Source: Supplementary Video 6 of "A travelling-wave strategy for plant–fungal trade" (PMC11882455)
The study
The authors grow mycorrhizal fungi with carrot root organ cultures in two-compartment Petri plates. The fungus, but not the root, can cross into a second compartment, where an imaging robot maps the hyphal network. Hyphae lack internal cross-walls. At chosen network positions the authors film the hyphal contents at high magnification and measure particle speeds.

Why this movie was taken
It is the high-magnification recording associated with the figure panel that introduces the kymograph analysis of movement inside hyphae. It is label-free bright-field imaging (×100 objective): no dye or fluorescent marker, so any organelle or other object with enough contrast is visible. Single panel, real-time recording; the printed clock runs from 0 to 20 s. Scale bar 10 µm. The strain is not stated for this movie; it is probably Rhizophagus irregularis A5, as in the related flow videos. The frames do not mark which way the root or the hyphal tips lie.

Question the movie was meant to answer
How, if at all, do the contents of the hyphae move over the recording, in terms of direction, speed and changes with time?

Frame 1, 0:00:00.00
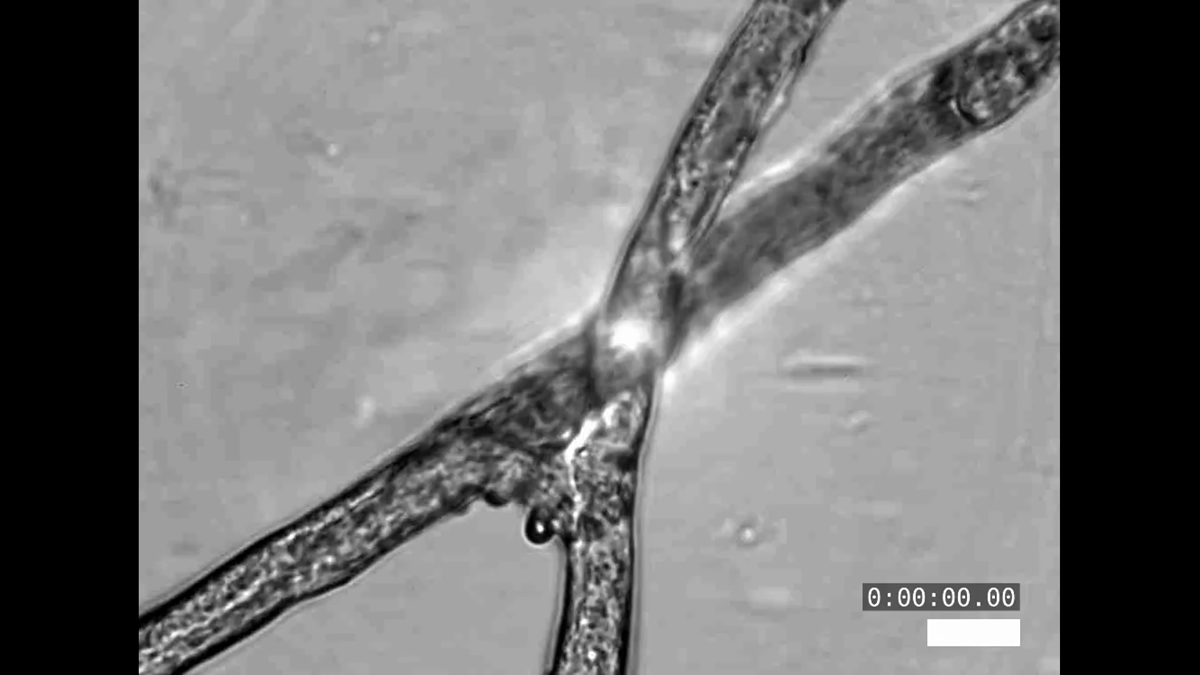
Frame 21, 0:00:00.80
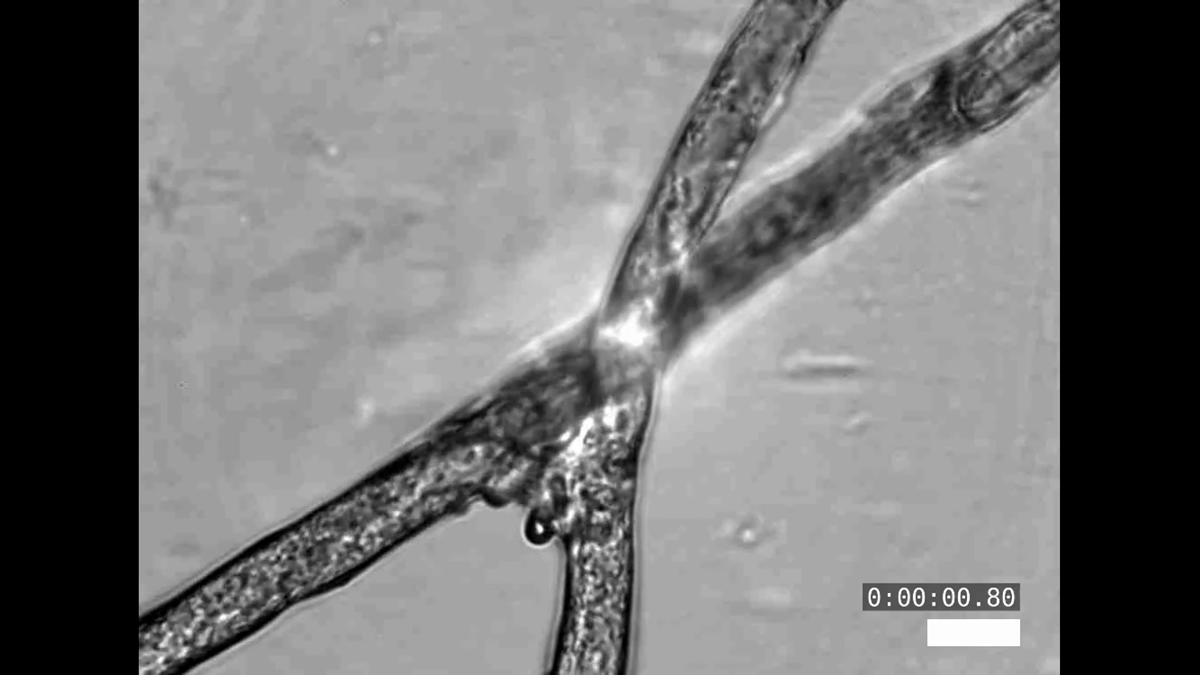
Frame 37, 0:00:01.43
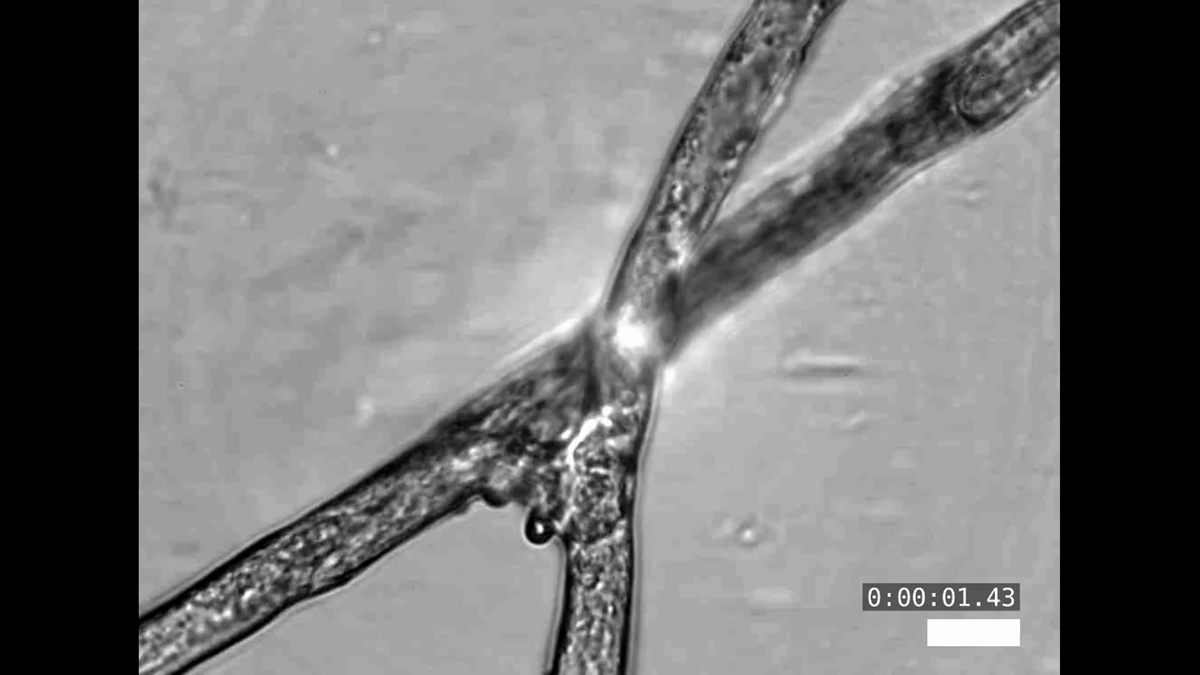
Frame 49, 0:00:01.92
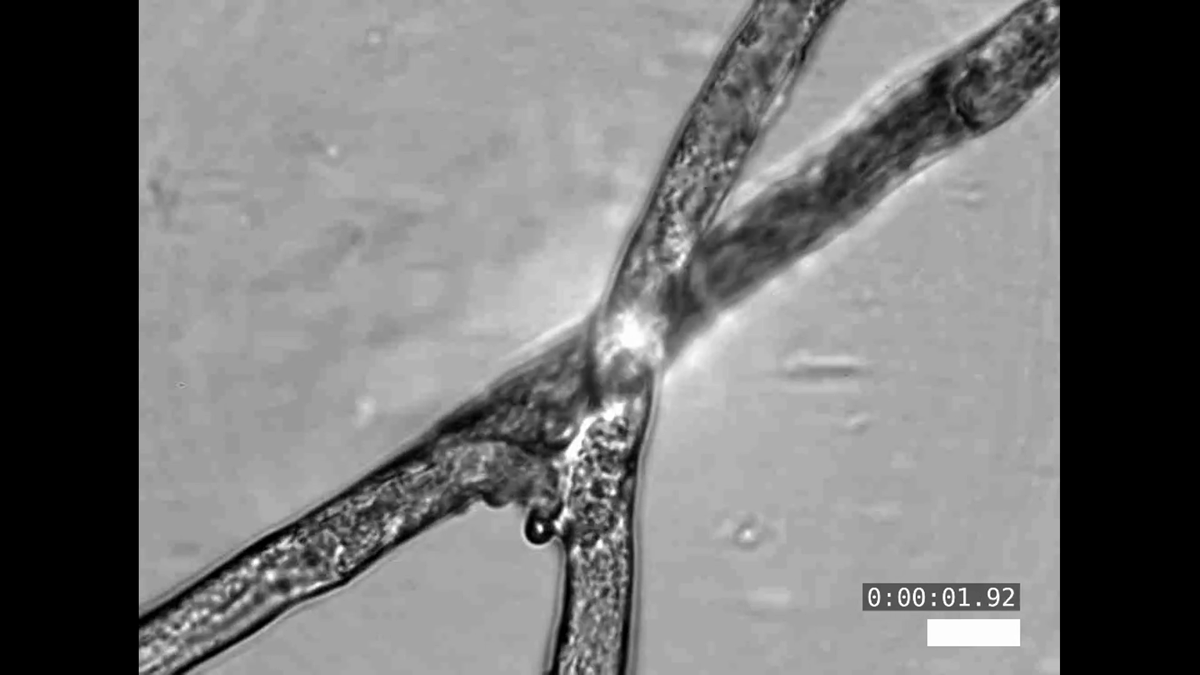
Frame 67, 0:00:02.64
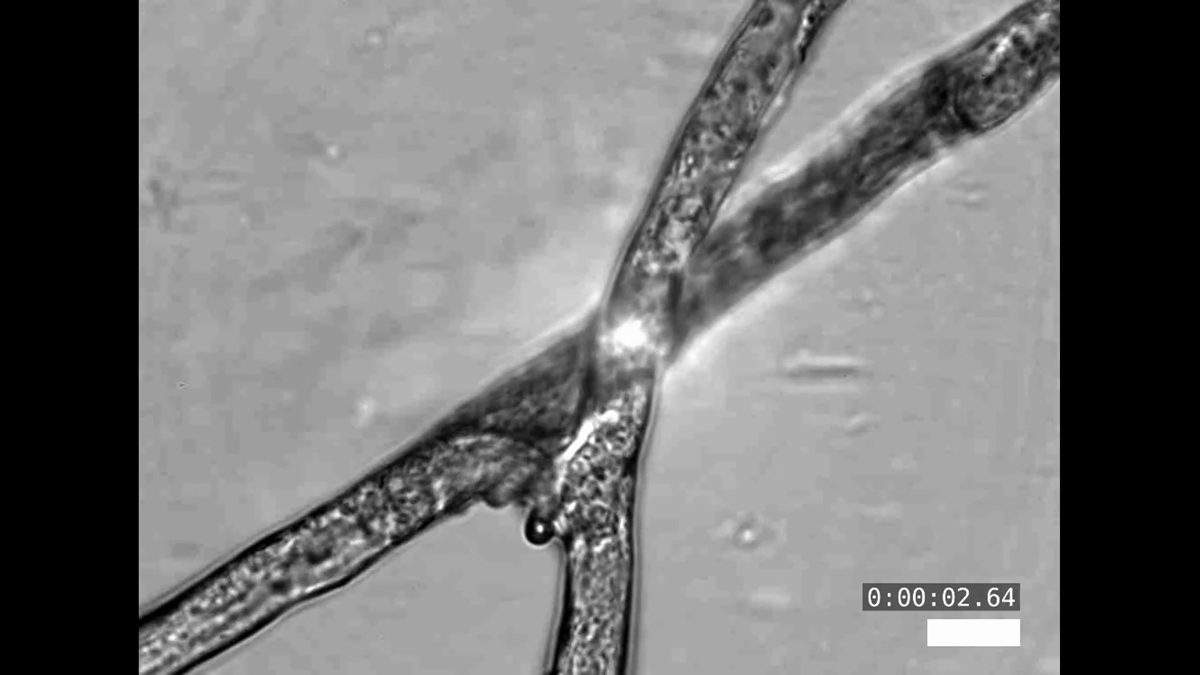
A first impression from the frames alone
Speed in the upper right arm tracks the sum of the two lower arms, suggesting a connected node from the start. Using the notes' speeds (µm/s; lower left + lower versus upper right): at 1.43 s 19+11 vs 34; 1.92 s 13+8 vs 25; 2.64 s 5+4 vs 10; 3.60 s 3+about 0 vs 3.5; 6.00 s 8+8.5 vs 15; 7.51 s about 10+10 vs 23. A fixed narrowing would give a constant upper right/lower left ratio, but that ratio falls to about 1.2 just when the lower arm is at rest. Inference: the lower arm may exchange with the upper right arm during both surges, contrary to the reading of two separately driven hyphae. Caveats: the upper arm also carries flow, the upper right arm is out of focus, and peak particle speed is not mean flux.

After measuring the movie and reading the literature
Matching speeds do not show shared flow
Where two fungal threads cross, speed in one arm often matches the sum of two others, but the fourth arm already carries one of those flows, so the match does not show that the threads share contents; a slow drift through a small bridge is clear only after about 8 seconds.

The test that would settle this, following contents across the bridge or measuring true flux in all four arms, could not be made from this label-free, single-plane movie. What follows concerns one crossing.

Contents surge from the lower to the upper arms, slow, and surge back. The first reader saw that upper right speed resembles lower left plus lower, and suggested a connected node from the start. The speeds are real: 20, 11 and 35 µm/s at 1.44 s, and 10, 10 and 24 the other way at 7.5 s. The sum lies within 25% of upper right at 17 of 25 sampled times, but at 0 of 6 around the reversal (3.6-4.6 s).

The match does not show exchange, because the upper arm was omitted. In the first surge it moves at the lower arm's speed (slope 0.99, r 0.99), and vectors run from lower straight into upper. That fluid cannot also feed the upper right arm. At 2.4-4.4 s replacing the lower by the upper arm fits equally well (rms 1.00 against 0.99), so regression cannot identify a route. In the second surge the sum does fit better than lower left alone (2.08 against 2.82); the upper arm could not be tracked well there, so exchange then stays open.

Visible speed is also not flux. It jumps from about 20 to 32 before the crossing and varies along the upper right arm. At an ordinary three-arm junction dominant speeds fail to balance in 19 of 19 sampled seconds, with the caveat that one faint fast layer was not traced. Shape or layering as the cause of the excess is inference.

Two hints of connection are weak within the reader's window. The lower arm reverses at 3.3-3.5 s and lower left near the junction at 4.4-5.0 s, but reversal times scatter by 0.6-1 s within the upper and upper right arms, as much as the gaps between arms. In the crotch bridge, texture converges at 0.2-3.2 s and diverges at 5-8 s, which fits merging and splitting or mere stirring. One-way drift above the static controls appears in 3 of 12 windows, all at 8 s or later and all towards the lower arm. The bridge is therefore probably open by then, though no object was followed across.

I conclude mainly separate through-flows at 0-8 s, with any exchange small and unproven. The authors already report incompressible flow along a hypha and fusion at about 34% of 128 overlaps. Only the arm-by-arm account of this crossing is new; Fig. 5 was seen in part and Fig. 1 and the Extended Data Fig. 10 image were not opened.

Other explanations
1. LOW supplies or receives a major share of UR's flow in both surges (reader; 15%). For: sum match 17/25; surge 2 fit. Against: UP already takes LOW's flow in surge 1; UP replaces LOW with equal fit at 2.4-4.4 s (1.00 vs 0.99); 0/6 matches at 3.6-4.6 s; slow bridge motion; 0 of 12 windows with LOW->LL through-drift.
2. Connected from the start with a small leak (a variant inside the best reading; about 25% as a definite statement). For: converging/diverging bridge pattern; LOW reverses before LL near the junction, and UR before it. Against: reversal scatter within arms equals or exceeds the gap between arms; no through-drift above control before 8 s.
3. Sealed at 0-8 s, bridge contents stirred by neighbouring flow, and opening or widening later (15%). For: all 3 clear windows are at 8 s or later. Against: no opening event was identified; texture drift is not tracer passage.
4. Other causes, such as wall compliance or vacuole motion producing unequal speeds (5%). Not tested.
The sum match as a flux balance: the same kind of speed balance fails at an ordinary junction in Supplementary Video 3 (19 of 19 seconds).

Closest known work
PMC11882455 (source, opened in passages): same movie; incompressible flow along one hypha, reversals, and fused overlaps are reported. Left as new: only the arm-by-arm speeds and bridge drift at this one crossing. PMC6775453 (opened, keyword passages): Phytophthora nuclei rerouted at branch points; differs in organism, tracked nuclei and no arm balance. Not opened, search listing only: PMC9938072 (anastomosis in R. irregularis networks), PMC2694278 (Neurospora streaming). Roper et al. 2013 on nuclear mixing in Neurospora was seen only as a reference inside PMC6775453.

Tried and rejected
Frame-to-frame correlation by lane was pulled towards slow cortical layers; replaced by semblance. Constant UR/LL is rejected for visible speeds only. The sum model is rejected as a mass balance because UP is omitted. My earlier use of reversal order as support for a leak is downgraded: within-arm scatter equals or exceeds the between-arm gap, and 2 of 9 LL windows never show clear inward flow. My earlier claim of a bridge flow reversing at about 4 s is narrowed: at 0.2-3.2 s motion converges and at 5-8 s it diverges, so no single through-flow exists then, and 4.1-4.5 s is not above control. Fits including UP after 5.9 s and mid-UR before 0.5 s were discarded. Cross-sections were only read roughly from wall profiles, so no flux was computed. No duplicate frames; image drift about 6 px in 20 s.

